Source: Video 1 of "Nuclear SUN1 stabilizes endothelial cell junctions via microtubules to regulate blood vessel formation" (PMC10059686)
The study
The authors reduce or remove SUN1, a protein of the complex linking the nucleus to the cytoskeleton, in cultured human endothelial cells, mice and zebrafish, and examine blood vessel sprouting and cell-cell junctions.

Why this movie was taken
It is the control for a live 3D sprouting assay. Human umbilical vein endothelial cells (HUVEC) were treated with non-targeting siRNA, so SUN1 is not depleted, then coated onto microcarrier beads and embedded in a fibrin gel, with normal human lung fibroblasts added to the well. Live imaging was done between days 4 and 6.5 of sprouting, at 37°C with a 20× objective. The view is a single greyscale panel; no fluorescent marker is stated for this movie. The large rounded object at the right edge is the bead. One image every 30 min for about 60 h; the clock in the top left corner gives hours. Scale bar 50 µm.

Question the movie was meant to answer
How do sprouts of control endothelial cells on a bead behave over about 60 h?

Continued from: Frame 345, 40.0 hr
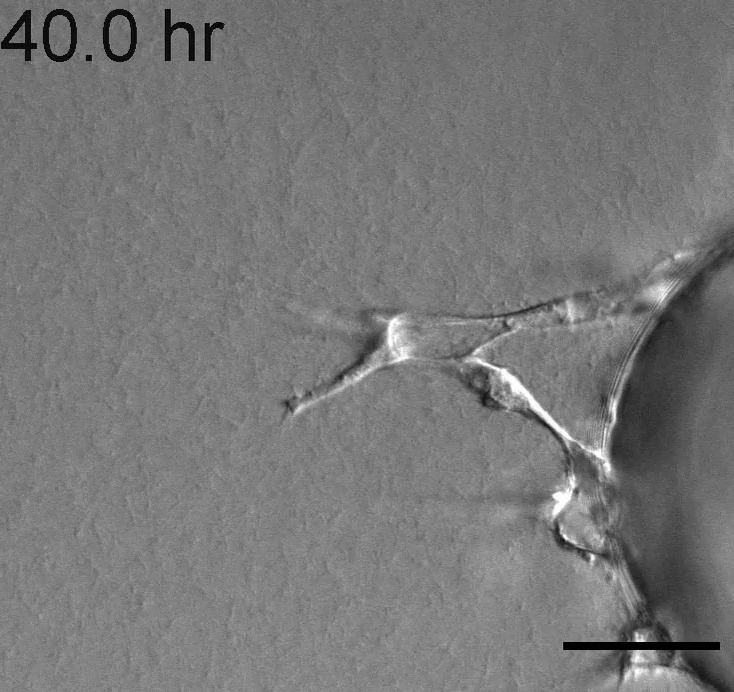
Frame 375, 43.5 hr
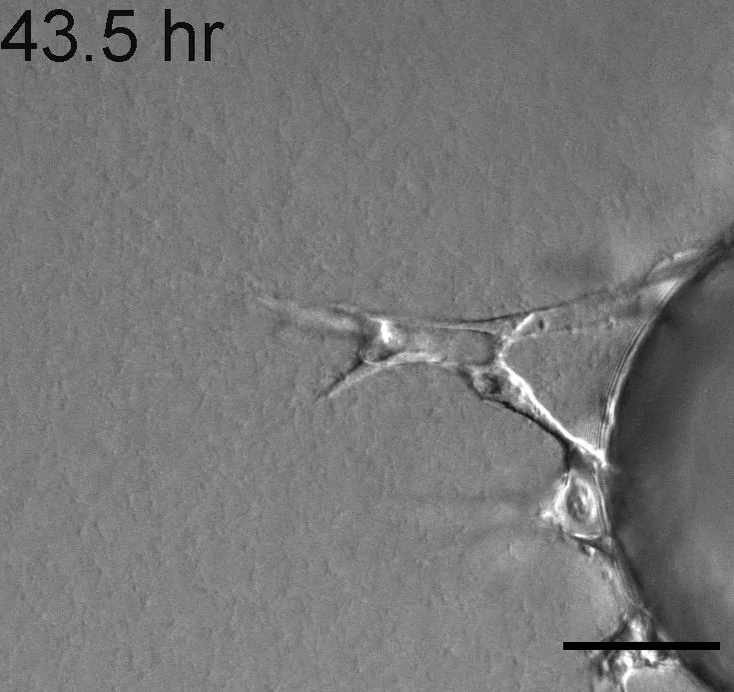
The joined sprouts are keeping their connection while the upper tip changes its leading branch. The hooked process withdraws about 10 µm and thins, while the forward process I had described as fading lengthens by about 10 µm and sharpens. Adhesion and actin assembly probably now favour the branch pointing away from the bead.

The join has lasted about 7 h. Granular material in the upper stalk moves outward and gathers beside it, leaving the stalk nearer the bead thinner. By 43.0 hr, the smooth region in the outer sprout ends in a rounded boundary at the join. A closed cavity is now more plausible, either an early lumen or a large vacuole, but a thinly spread cell bounded by its neighbours could look the same.

The middle leader's bulge blebs at 41.0 hr, then settles into a round inclusion, consistent with transient contraction or vacuolation. The lower cell develops a dark centre by 42.5 hr and a ringed oval by 43.5 hr; a vacuole, early lumen or rounding cell are all possible.

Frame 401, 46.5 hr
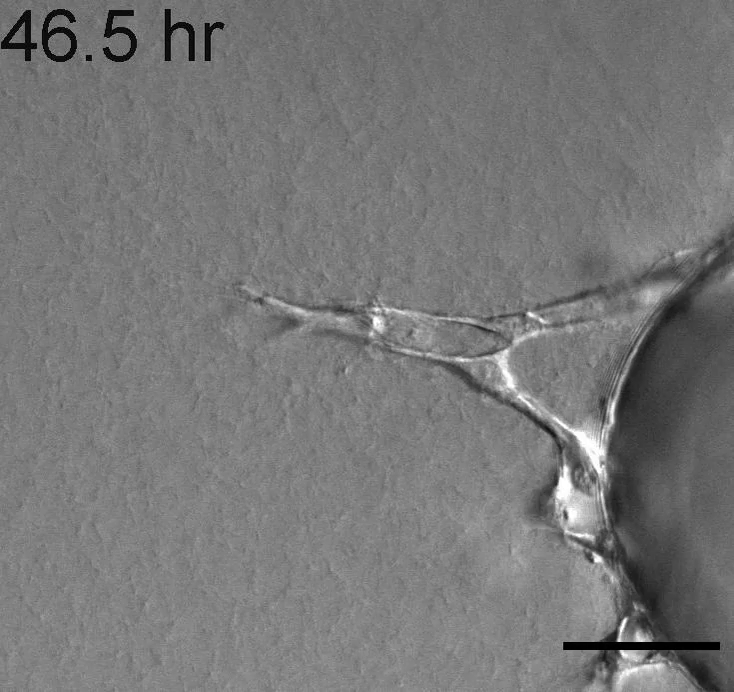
The joined sprouts are consolidating into a smoother, branched cord, and a cavity is becoming more convincing in the outer part. From 45.0 hr the smooth region there gains a sharp, nearly complete outline. By 46.5 hr it is an oval about 40 µm long whose bead-side end has tapered and moved about 5 µm past the join. An early lumen or a large vacuole fits better than before, but a thinly spread cell remains possible. A smaller clear compartment in the upper stalk, sharpest at 46.0 hr, is less certain, and no continuity between the two is shown.

The middle leader loses its round inclusion by 45.0 hr and flattens into a smooth strut, so the join has now lasted about 10 h. The tip cell fully retracts its hooked process by 44.5 hr, while its forward branch gains about 5 µm and thickens, supporting the switch in leading branch.

The lower cell's ringed oval vanishes by 45.0 hr, leaving a smooth, bright-edged area, which argues against a stable lumen there. Its long defocused process fades, probably by retraction.

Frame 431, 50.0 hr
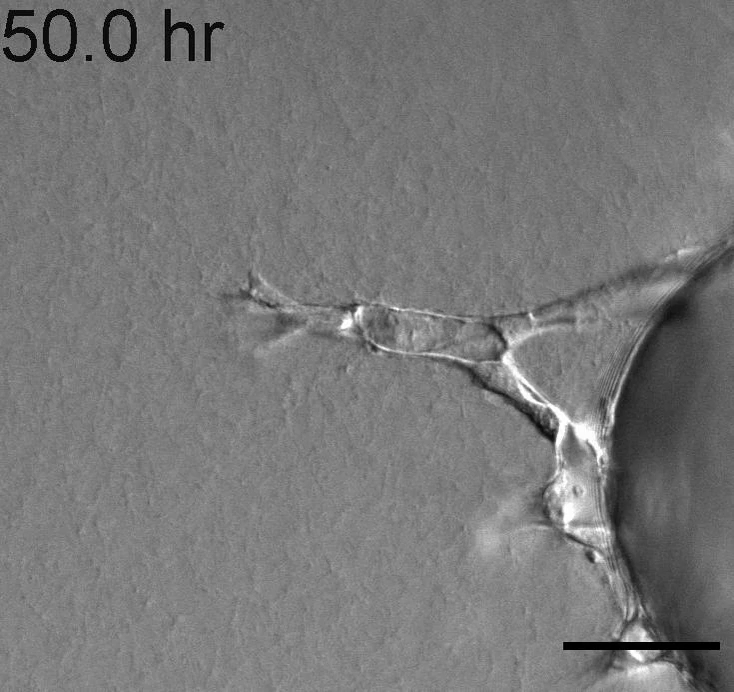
The joined sprouts keep their connection, now about 13.5 h old, while new cell material enters the middle arm and the outer cavity holds. The lower cell rounds up around a dark, granular body from 48.5 hr, granular material bunches at the arm's base at 49.5 hr, and a granular bulge occupies the arm by 50.0 hr. This suggests a cell or its contents moved 20-25 µm in the last hour, probably as a follower using the existing strand as a track. Division with one daughter entering is possible, but two daughters are not resolved.

The outer cavity's tapered bead-side end becomes broad and blunt by 49.0 hr, while its far end shifts several micrometres outward. Its persistence favours a lumen or large vacuole over transient blebbing, though granular texture inside leaves a spread cell possible.

The tip cell gains little ground but re-forks from 48.0 hr, renewing its probing. From 47.5 hr the lower cell's side sends out a broad, rounded, defocused lobe at a different angle from the thin process that faded earlier, so this is probably a new attempt at invasion rather than the old process coming back into focus.

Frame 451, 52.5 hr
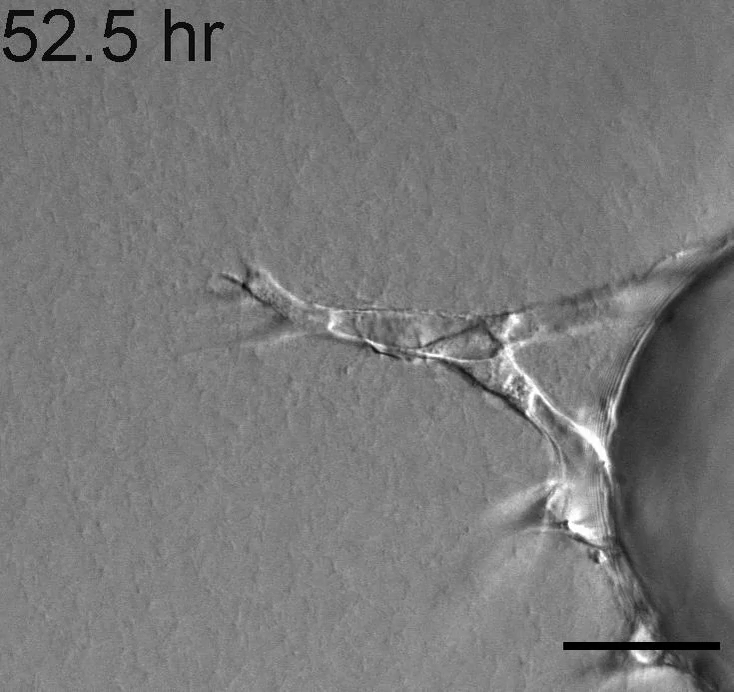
The joined sprouts are still moving cell material outward along the middle arm, which fits a follower advancing on an existing track. The granular body moves about 10-15 µm toward the join, mostly by 51.5 hr, then nearly stops. Behind it, a smooth, clear zone now runs from the lower cell into the arm between sharp edges. This zone could be an extending lumen or a thinly stretched cell trailing its granular body; no junctions or flow distinguish them.

The outer cavity's far boundary shifts almost 10 µm toward the tip, but a diagonal border crosses its bead-side half and sharpens by 52.0 hr. An overlapping cell edge or a septum between compartments would fit, so my case for one simple cavity is weaker. Granular material also gathers in the upper stalk beside the join, now about 16 h old.

The tip cell thickens behind its fork, while a hair-thin, faint extension of its lower branch appears from 51.5 hr and reaches roughly 25 µm farther, renewing exploration. The lower cell's rounded outline shrinks as defocused processes spread from it, suggesting that it is emptying or respreading.

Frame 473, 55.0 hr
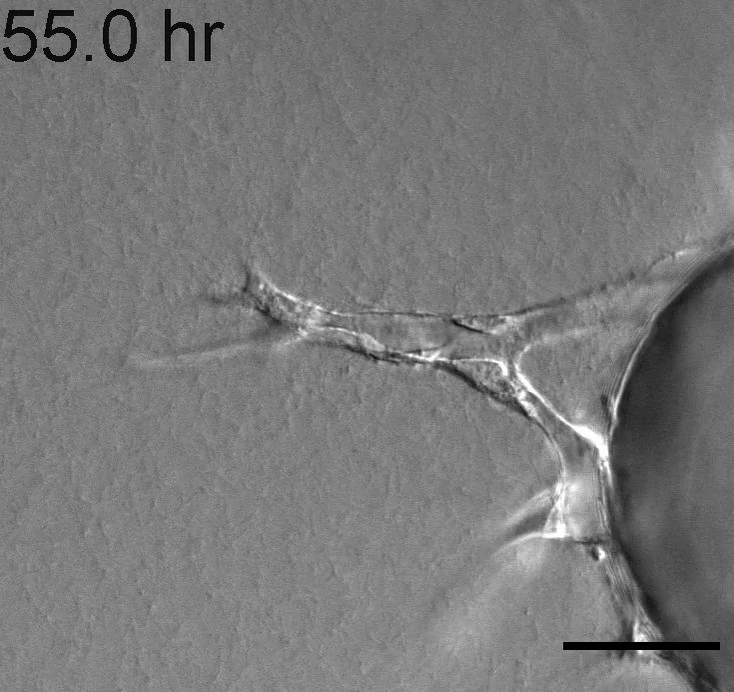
The joined sprouts are probably opening the partition between their outer cavity and the upper stalk, the best sign yet that separate spaces are merging. The diagonal border I described swings round into a pointed end at the join by 53.0 hr and breaks open by 54.0 hr. By 54.5 hr only a short dark remnant stays on the upper wall, and the clear region passes the join into a smooth funnel toward the bead. Lumen coalescence fits, but an overlapping cell sliding back could look the same; flow and polarity are not shown.

The follower's granular body stalls and flattens along the middle arm's outer wall, beside the lasting clear zone. At 54.5-55.0 hr the border between it and the outer space bends inward, leaving a gap of about 2 µm along the arm's bead-facing wall, a possible first opening toward the middle arm. The join is now about 18.5 h old.

The tip cell's forward fork draws back several micrometres and its body becomes granular, while its defocused lower branch gains about 15 µm, mostly after 53.5 hr, suggesting another switch in leading branch. The lower cell loses its granular contents and tightens into a thin, bright-edged wall.

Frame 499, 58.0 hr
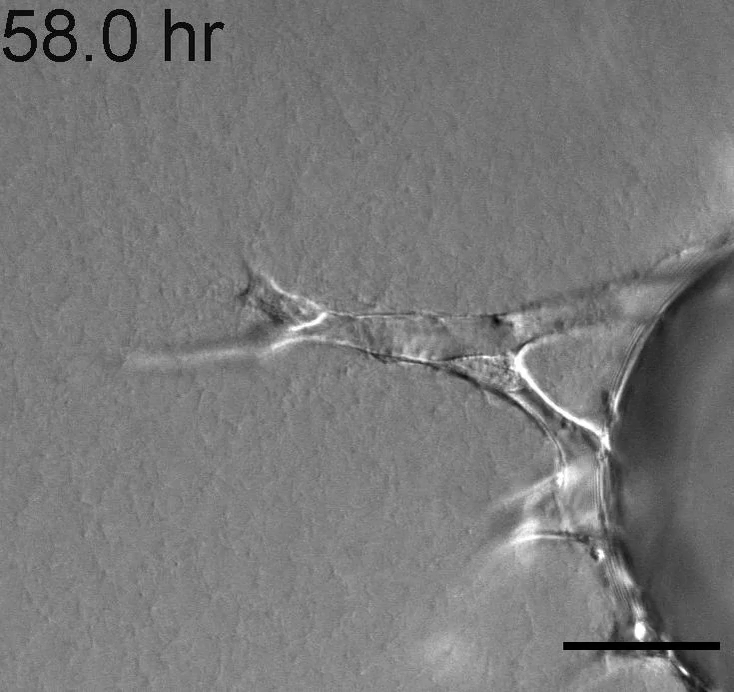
The joined sprouts are settling into a smooth-walled, branched structure, and the opening between the outer cavity and upper stalk has mostly held for about 4 h. The dark remnant shrinks to a spot on the upper wall, and the clear region tapers toward the bead. At 57.0-57.5 hr, however, a fine bright edge reaches from the upper wall almost to the join before disappearing by 58.0 hr, so a thin partition may have re-formed briefly. Persistence overall favours merged lumens, though a thin cell spread across the gap remains possible.

The middle arm no longer appears to share that space: the narrow gap beside the follower closes from 56.0 hr. The arm's clear zone ended in a sharp, blunt boundary against the follower's granular body at 56.0-57.0 hr. That body then compacts into a wedge at the join, now about 21.5 h old, perhaps plugging the arm.

The tip cell withdraws its faint forward process while the lower branch thickens without lengthening. A sharp border now separates the granular tip from that branch, so the branch may belong to a neighbouring cell rather than being the tip cell's new leader.

The lower cell's tight wall loosens, and its edge spreads steadily about 13 µm into the gel, so invasion resumes there.

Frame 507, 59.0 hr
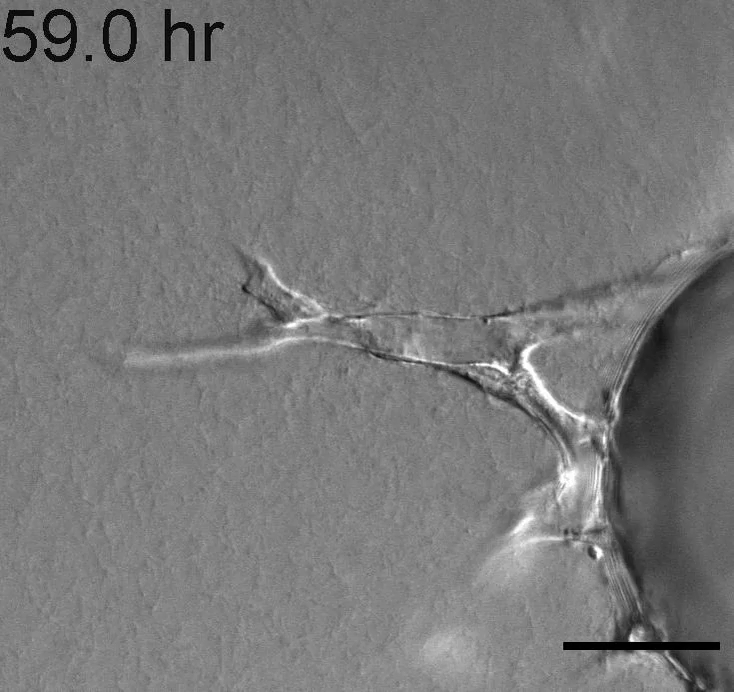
The joined sprouts are remodelling at their junction, now about 22.5 h old. The follower's granular wedge spreads back along the middle arm, and by 59.0 hr the sharp border that ran across to the gel-side wall stops short of it, turning inward. A narrow gap like the one at 54.5-55.0 hr has therefore reopened, which loosens the plug I suggested, perhaps as a step toward opening the arm into the outer space; granular material still fills the arm beyond it and no continuity is shown. The arm's base also broadens: its corner with the bead layer, a sharp point at 58.0 hr, fills in by about 5-8 µm, as expected if cell material spreads there and eases a tensed edge.

The outer clear region is again open toward the bead, with its dark remnant nearly gone and no edge crossing it, further supporting merged lumens. The tip keeps its fork and the lower branch holds its length. The lower cell's upper, defocused process mostly withdraws, so invasion there remains tentative.

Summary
Endothelial cells on a bead build branched sprouts in fibrin by cycles of protrusion, anchorage and retraction, while thin stalks keep them tethered. At 0.0 hr one sprout reaches about 60 µm, and neighbouring cells only probe. By 5.0 hr a second sprout leads below it, and a fine bridge between the two forms and is then lost by about 10 hr. A probable division in the lower sprout (17.0-18.5 hr) adds a cell that returns to the bead by about 22 hr. The sprouts touch again at 35.0 hr, separate briefly, and from about 36.5 hr keep a continuous join, probably an anastomosis, still present at 59.0 hr. Material then moves along both arms, and a clear cavity sharpens at 46.5 hr. It apparently opens toward the bead by 54.5 hr. The upper sprout's forked tip gains roughly 75 µm overall, nearly all by 46.5 hr; a separate lower branch later reaches farther. The surrounding fibrin is drawn toward the sprouts, so the cells probably pull on their matrix. Integrin adhesion, actomyosin tension and VE-cadherin contacts probably drive this, but none is labelled.

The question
Control sprouts behave dynamically but persistently: fine processes extend and withdraw within hours, yet the two main sprouts keep their hold on the bead, lengthen overall and join. The frames at 0.0, 14.0 and 35.0 hr show uneven advance, 46.5 hr shows the joined, widened structure, and 59.0 hr shows it still intact with a long outer branch. Not every attempt succeeds: cells lower on the bead repeatedly start and stall. The movie answers the question clearly for the shape and movement of these two sprouts, but only partly for control cells in general. It shows one side of one bead, resolves no junctions or proven lumens, and cannot by itself reveal what SUN1 contributes.

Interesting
1. Two apparent spaces merge at the join (46.5-54.5 hr). The opening is crossed by a fine edge at 57.0-57.5 hr and is clear again at 59.0 hr. This could be lumen coalescence after anastomosis. Confidence is moderate to low, because a thinly spread cell could look the same. Live VE-cadherin and F-actin labels, podocalyxin staining for apical membrane, and dye injection would test it.

2. A presumed daughter cell returns to the bead after division (17.5-22.5 hr). Proliferation may therefore not lengthen a sprout directly. Turning back is not rare elsewhere: in sprouts from mouse aorta about a quarter of tracked cells did so (PMC6594931). Division is likely and the return is moderately certain. H2B-labelled nuclei in mosaic-coloured cells would allow lineage tracking.

3. Fibrin above the sprouts moves about 12 µm toward them, relative to gel far below. About 4 µm comes by 14 hr, little until 28.5 hr, and most of the rest by 43.5 hr, as the tip steers and the sprouts join. Afterwards it nearly stops. The movement is clear and converges on the sprouts, but fibroblasts or sprouts out of view could contribute. Beads in the fibrin with acute myosin inhibition would show whether these cells pull, and how much the join relieves the load.

